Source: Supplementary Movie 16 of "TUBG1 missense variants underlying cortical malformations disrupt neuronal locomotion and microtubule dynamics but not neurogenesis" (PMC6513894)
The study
The authors examine how human TUBG1 missense variants linked to cortical malformations act on the developing mouse cortex, using in utero electroporation, cultured cells and a knock-in mouse carrying the Tyr92Cys variant (Tubg1 Y92C/+).

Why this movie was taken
It is the wild-type (Tubg1 WT) recording, to be compared with a matching one from Tubg1 Y92C/+ mice. Neuronal precursors were electroporated at E14.5 with a GFP reporter under the neuron-specific NeuroD promoter, so green marks electroporated neurons. Brains were cut at E16.5 into 300 µm slices, cultured for about one day and imaged by confocal microscopy (25x objective). Methods state 40 to 50 optical planes 0.5 µm apart, every 30 min for 10 h; the file has 20 frames. Single panel, with no clock, scale bar or region labels in the frames shown; how the planes were combined is not stated.

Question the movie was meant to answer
What do GFP-expressing neurons in a wild-type cortical slice do over about 10 h, in position, speed, pausing and cell shape?

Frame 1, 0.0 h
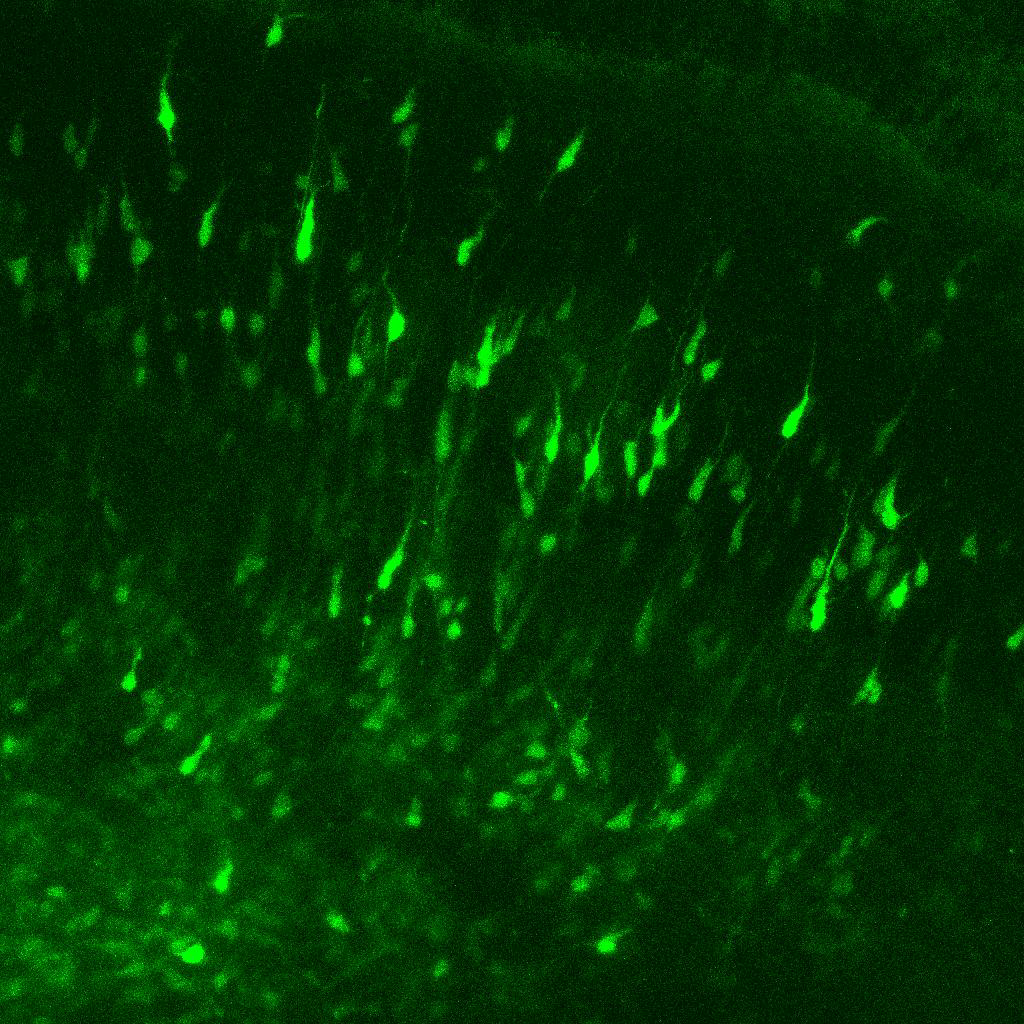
The slice catches one cohort of newborn projection neurons partway along their climb from the germinal zone, where they were born around E14.5, to the cortical plate under the pia. NeuroD-driven GFP switches on once precursors commit to the neuronal fate, so it fills young neurons rather than the radial glia whose fibres, unlabelled here, probably guide them. In cortex generally, such neurons are first multipolar in the intermediate zone, then become bipolar and move saltatorily: the leading process extends, the centrosome advances into it, and microtubules and motors pull the nucleus after. Gamma-tubulin nucleates microtubules and is concentrated at the centrosome, which is why TUBG1 variants might disturb this cycle; this wild-type slice sets the normal speed and pausing.

The cohort is already spread across the wall. Many upper neurons have a spindle soma and a single leading process aimed at the presumed pial edge, some with a thin trailing process, as expected of locomoting cells; one has a forked leading process. Deeper, toward the presumed ventricular side, shorter, rounder or irregular cells crowd together, probably including multipolar neurons not yet polarised, though processes leaving the imaged planes could look similar. Polarity suggests direction; movement itself is not yet shown.

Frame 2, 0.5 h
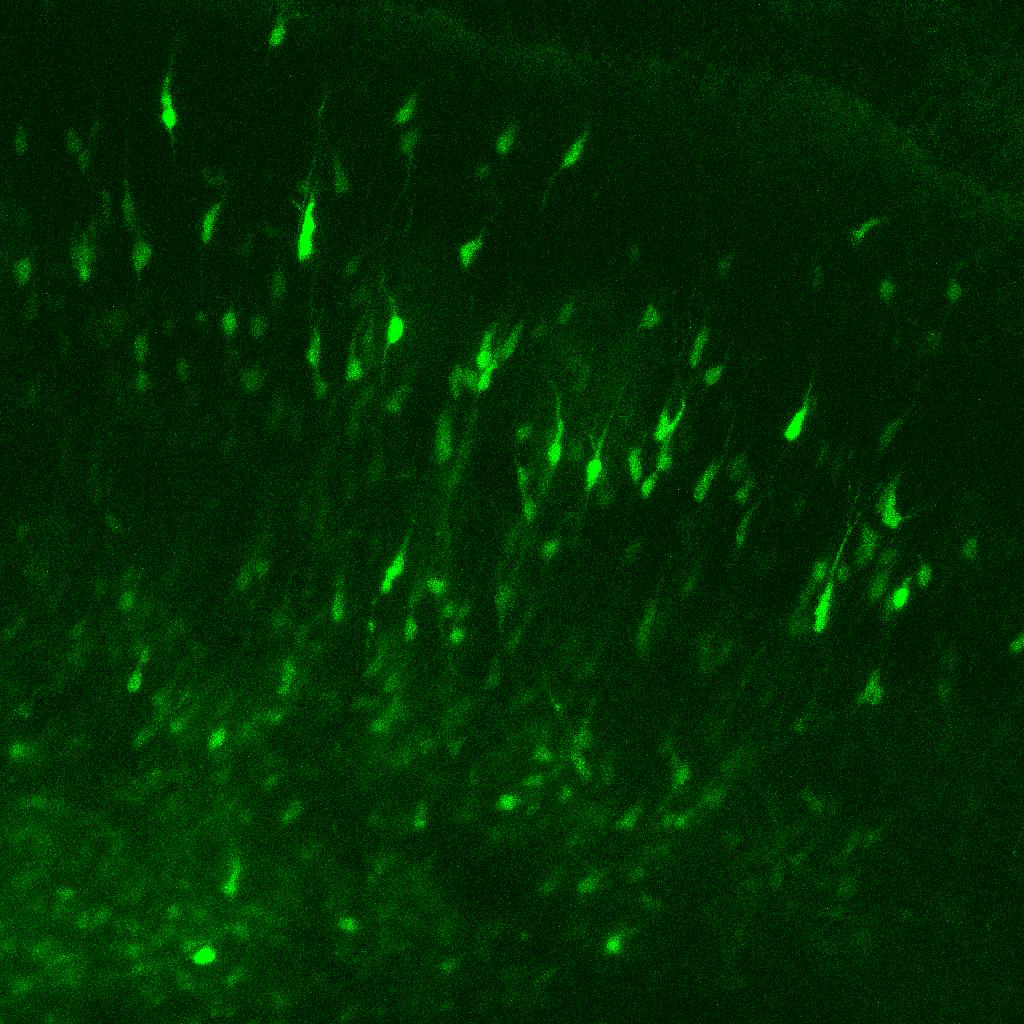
Over this first half hour most of the cohort stays put, as expected of saltatory migration sampled in a short window: the upper bipolar neurons keep their leading processes aimed toward the pia, but their somata barely advance beyond a small shift shared with their neighbours, probably slice drift. These cells are probably between nuclear jumps.

The clearest exception is deep in the wall. A neuron that had a thick leading process now has its soma about where that process ended, and the process is no longer evident. This fits nucleokinesis, with the nucleus pulled into the leading process, though a focus change could also hide the process. Just below it, another neuron has become slimmer and longer with little soma advance, perhaps extending before a jump.

Some upper cells also change shape without travelling, such as a spindle soma that has rounded below a short fork. The field is dimmer, so thin processes that seem to vanish need not have retracted.

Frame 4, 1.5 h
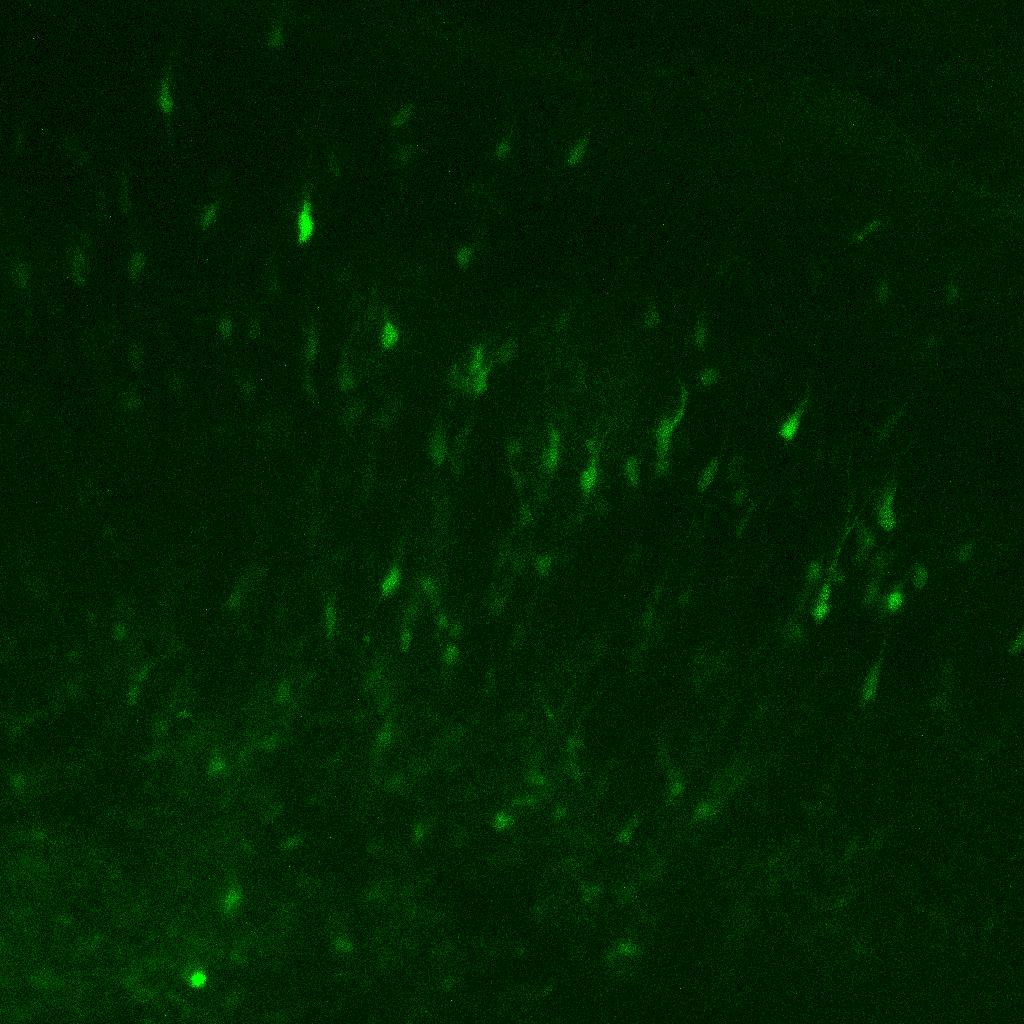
Polarisation and branch selection advance more than soma travel over this hour. Near the lateral edge of the cohort, an irregular, roughly triangular neuron becomes a slim spindle with one pia-directed process, yet its soma stays almost in place. Just above it, a neuron loses its side branch and keeps the pial one, and the forked upper neuron now shows a single long, curved leading process. Migrating neurons are known to select one branch by retracting others, with microtubules probably stabilising the survivor, but the marked dimming could hide thin branches.

One clear soma advance occurs in an upper bipolar neuron near the pia: its soma moves into the base of its leading process, mostly in the first half hour, then holds, as expected of a nuclear step and pause. Most other bipolar somata stay paused. Deep cells shift together toward the ventricular side, which is probably slice deformation rather than retrograde migration.

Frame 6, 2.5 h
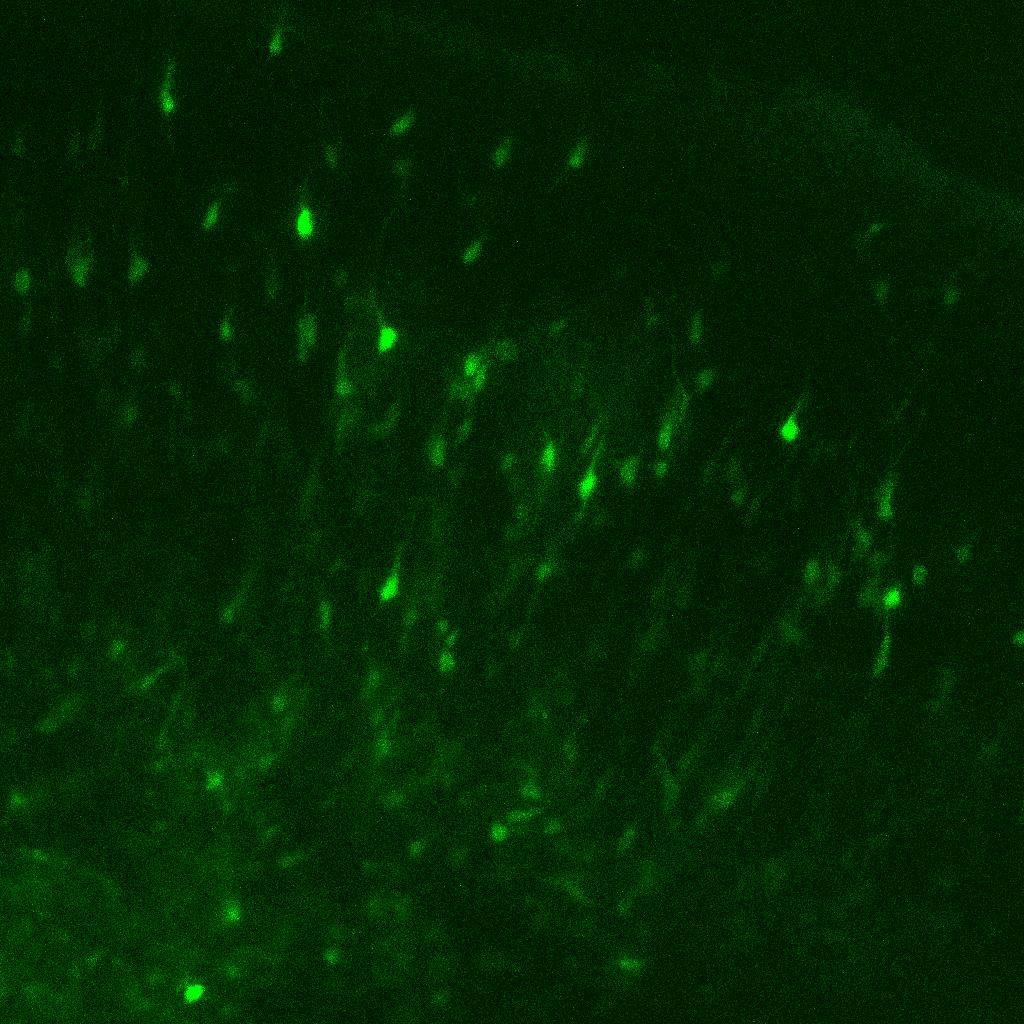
Two neurons now take nuclear steps that fit the two-stroke cycle, both mainly in the second half hour. Near the lateral edge, the slim spindle, probably the one that had polarised earlier, moves its soma pialward into the position of its leading process while the bright neuron just above it stays put. Deeper, an elongated neuron with a process reaching pialward by 2.0 h has its soma farther along that path at 2.5 h, against the continuing ventricular shift of its neighbours, though overlapping cells could mimic this.

Most upper neurons remain paused. Several have a compact, rounded soma below a thin leading process, as expected between steps, when the centrosome probably moves ahead of the nucleus. A fine process now continues pialward beyond the tip of the bent upper neuron. It lies farther along than the arm lost near the soma, so it does not restore that arm, and it may belong to an overlapping cell.

One lateral neuron with a very long leading process is gone by 2.0 h; it may have left the imaged planes, and neither its migration nor its death can be inferred.

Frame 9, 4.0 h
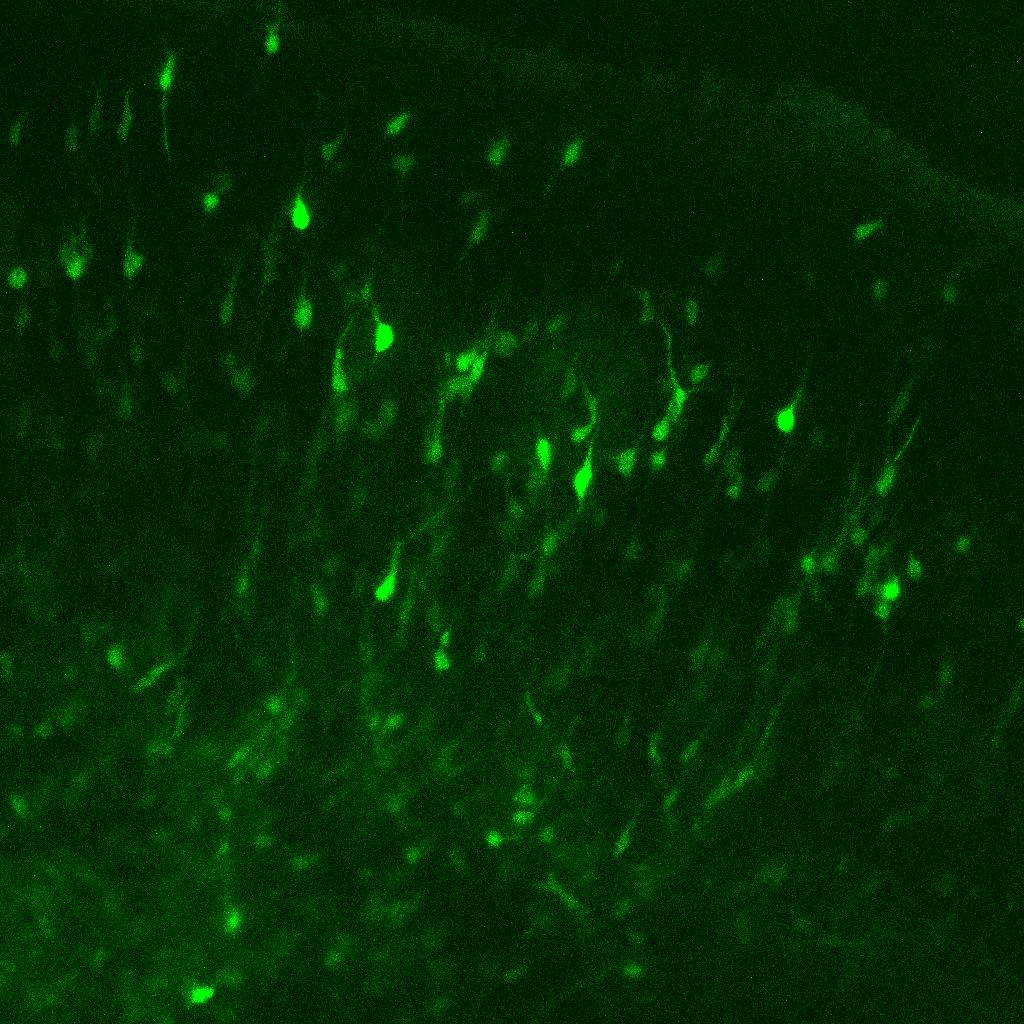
Several bipolar neurons advance their nuclei while others remodel their leading processes with the soma held, so the cohort steps out of synchrony. The upper bipolar neuron that stepped earlier moves its soma farther into the space its leading process occupied, mostly by 3.5 h, and now shows a long, thin trailing process. At the lateral edge, the slim spindle keeps climbing, slowing until it sits just beneath the bright paused neuron and looks rounder. Both outpace their neighbours; a neuron still closer to the pia stays in place.

Other cells hold position. A mid-wall neuron has a longer, angled leading process by 3.5 h. The upper branched neuron keeps a compact soma, while a second, bright body lies at the branch point with its own long process running pialward. This is more probably an overlapping neuron coming into view than a part of the first cell.

The field is brighter, so some newly visible processes may not be new growth. Upper cells shift slightly pialward and deep ones ventricularly, suggesting slice stretching.

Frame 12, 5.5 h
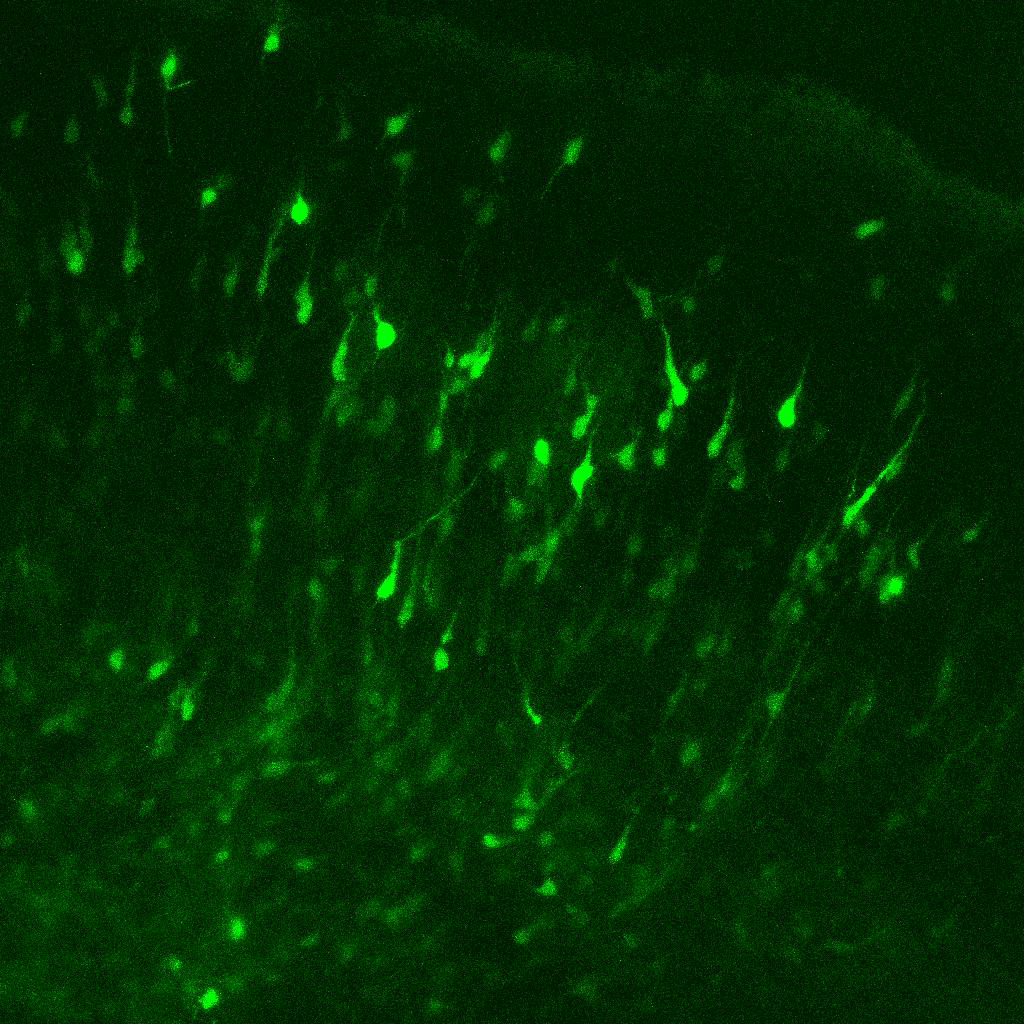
Locomotion now shows its uneven rhythm most clearly in a deep lateral neuron. It climbs pialward from among the streaked deep cells, quickly until 5.0 h and then hardly at all, and its elongated soma shortens below a long leading process. This fits nuclear steps followed by a pause, and the distance far exceeds any shift of its neighbours.

Most bright upper neurons still pause. The mid-wall neuron keeps its soma in place while its kinked leading process shows more of its length. The uppermost climber has slowed and rounded, and by 5.0 h a side branch stands out near the base of its trailing process, the process that usually becomes the axon (PMC5440592). At the bent upper neuron's branch point, two stacked somata are now distinct, the upper one bright with a thick leading process. Two long neurons, one lateral and one upper, brighten in place, probably entering the imaged planes.

Near the ventricular side, a bright compact cell without processes sheds small specks from 4.5 h. Such blebbing suggests that it is dying, though no death marker is present.

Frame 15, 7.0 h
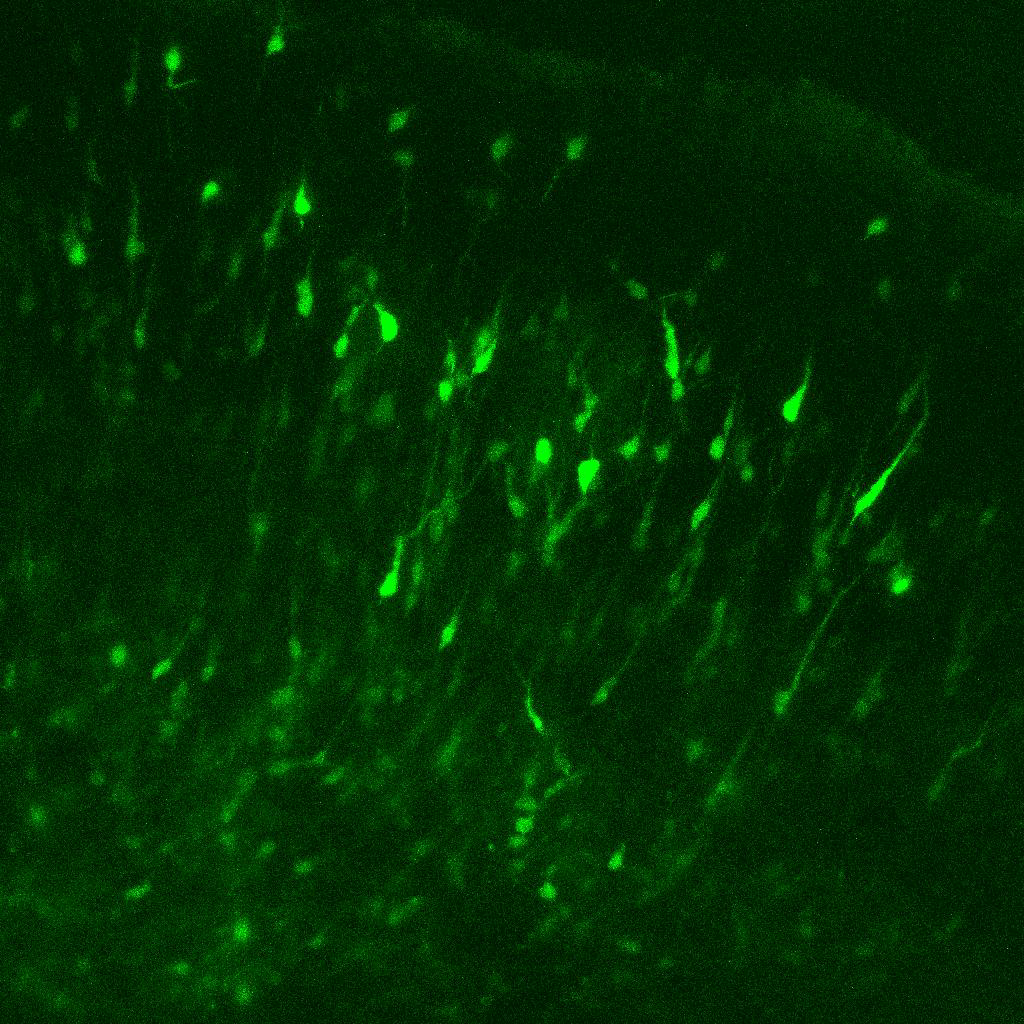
Several neurons now complete nuclear steps while bright neighbours hold still, so the cohort keeps moving out of phase. In the mid-wall, one soma jumps pialward between 5.5 and 6.0 h, then slows and stops behind a small group of cells. Another mid-wall neuron steps only after 6.0 h: its soma is stretched along its former leading process at 6.5 h and compact farther on by 7.0 h. Deeper, a neuron apparently moves into a process already laid out at 5.5 h, then nearly halts with a new thin leading process ahead.

One paused mid-wall neuron shows the two strokes in order. A small swelling in its leading process moves ahead by 6.5 h, and the soma closes on it by 7.0 h. In cortex, such a dilation receives the centrosome before the nucleus moves (PMC8353494); here that is inferred, and a small overlapping cell could mimic it.

The brightest upper neuron's soma stretches into its thick leading process and its rear advances about one soma width, mostly by 6.5 h, while the neuron below closes in behind it. The kinked neuron remains paused, as does the deep lateral climber, whose leading process appears much longer.

Near the ventricular side, the cell that had been shedding specks loses its main body by 6.0 h, leaving fragments, which probably completes its death.

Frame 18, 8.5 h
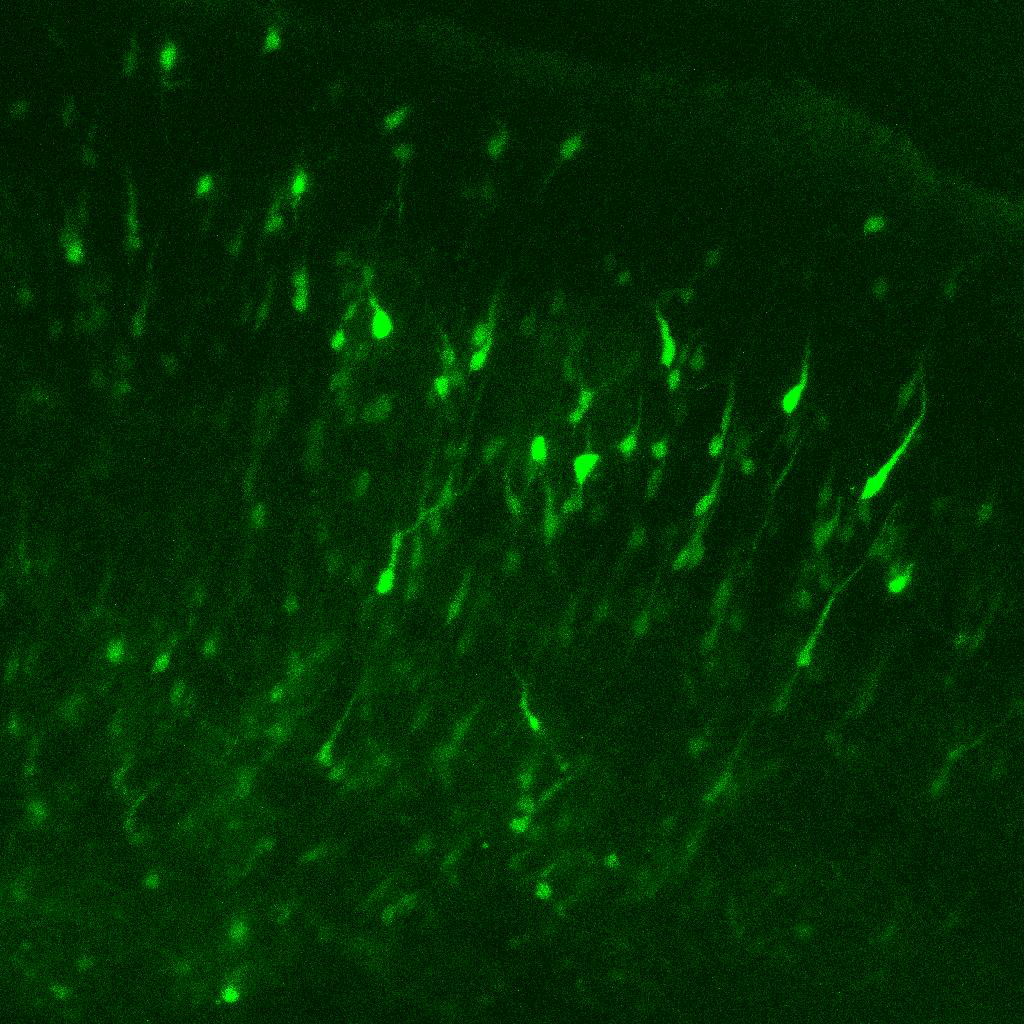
The deep lateral neuron that climbed until 5.0 h and then held its soma for about two and a half hours, while its leading process lengthened, now moves again. It stays put to 7.5 h, its soma stretches into the process by 8.0 h and is more compact again farther pialward by 8.5 h, as expected if the nucleus is pulled toward a process already laid out. The bright lateral neuron beyond it moves its soma up its process while the visible tip stays nearly fixed, so that process shortens.

The deeper neuron that had nearly halted by 7.0 h climbs in every half hour, so steps can follow one another without a hold that this sampling resolves. A faint upper neuron also creeps pialward throughout. A deep cell lying almost tangentially at 7.0 h already has a thin pia-directed process at its far end; its soma slides to that bend by 8.0 h and the process thickens, so the cell turns to a radial orientation before climbing.

Most bright upper neurons and the kinked one remain paused. The bright upper soma, having advanced, now holds and becomes more compact. The uppermost climber's trailing process and side branch fade though its soma stays bright, through retraction or leaving the imaged planes. Near the ventricular side, a bright round body lies close to where the cell fragmented; whether it is another cell is unclear.

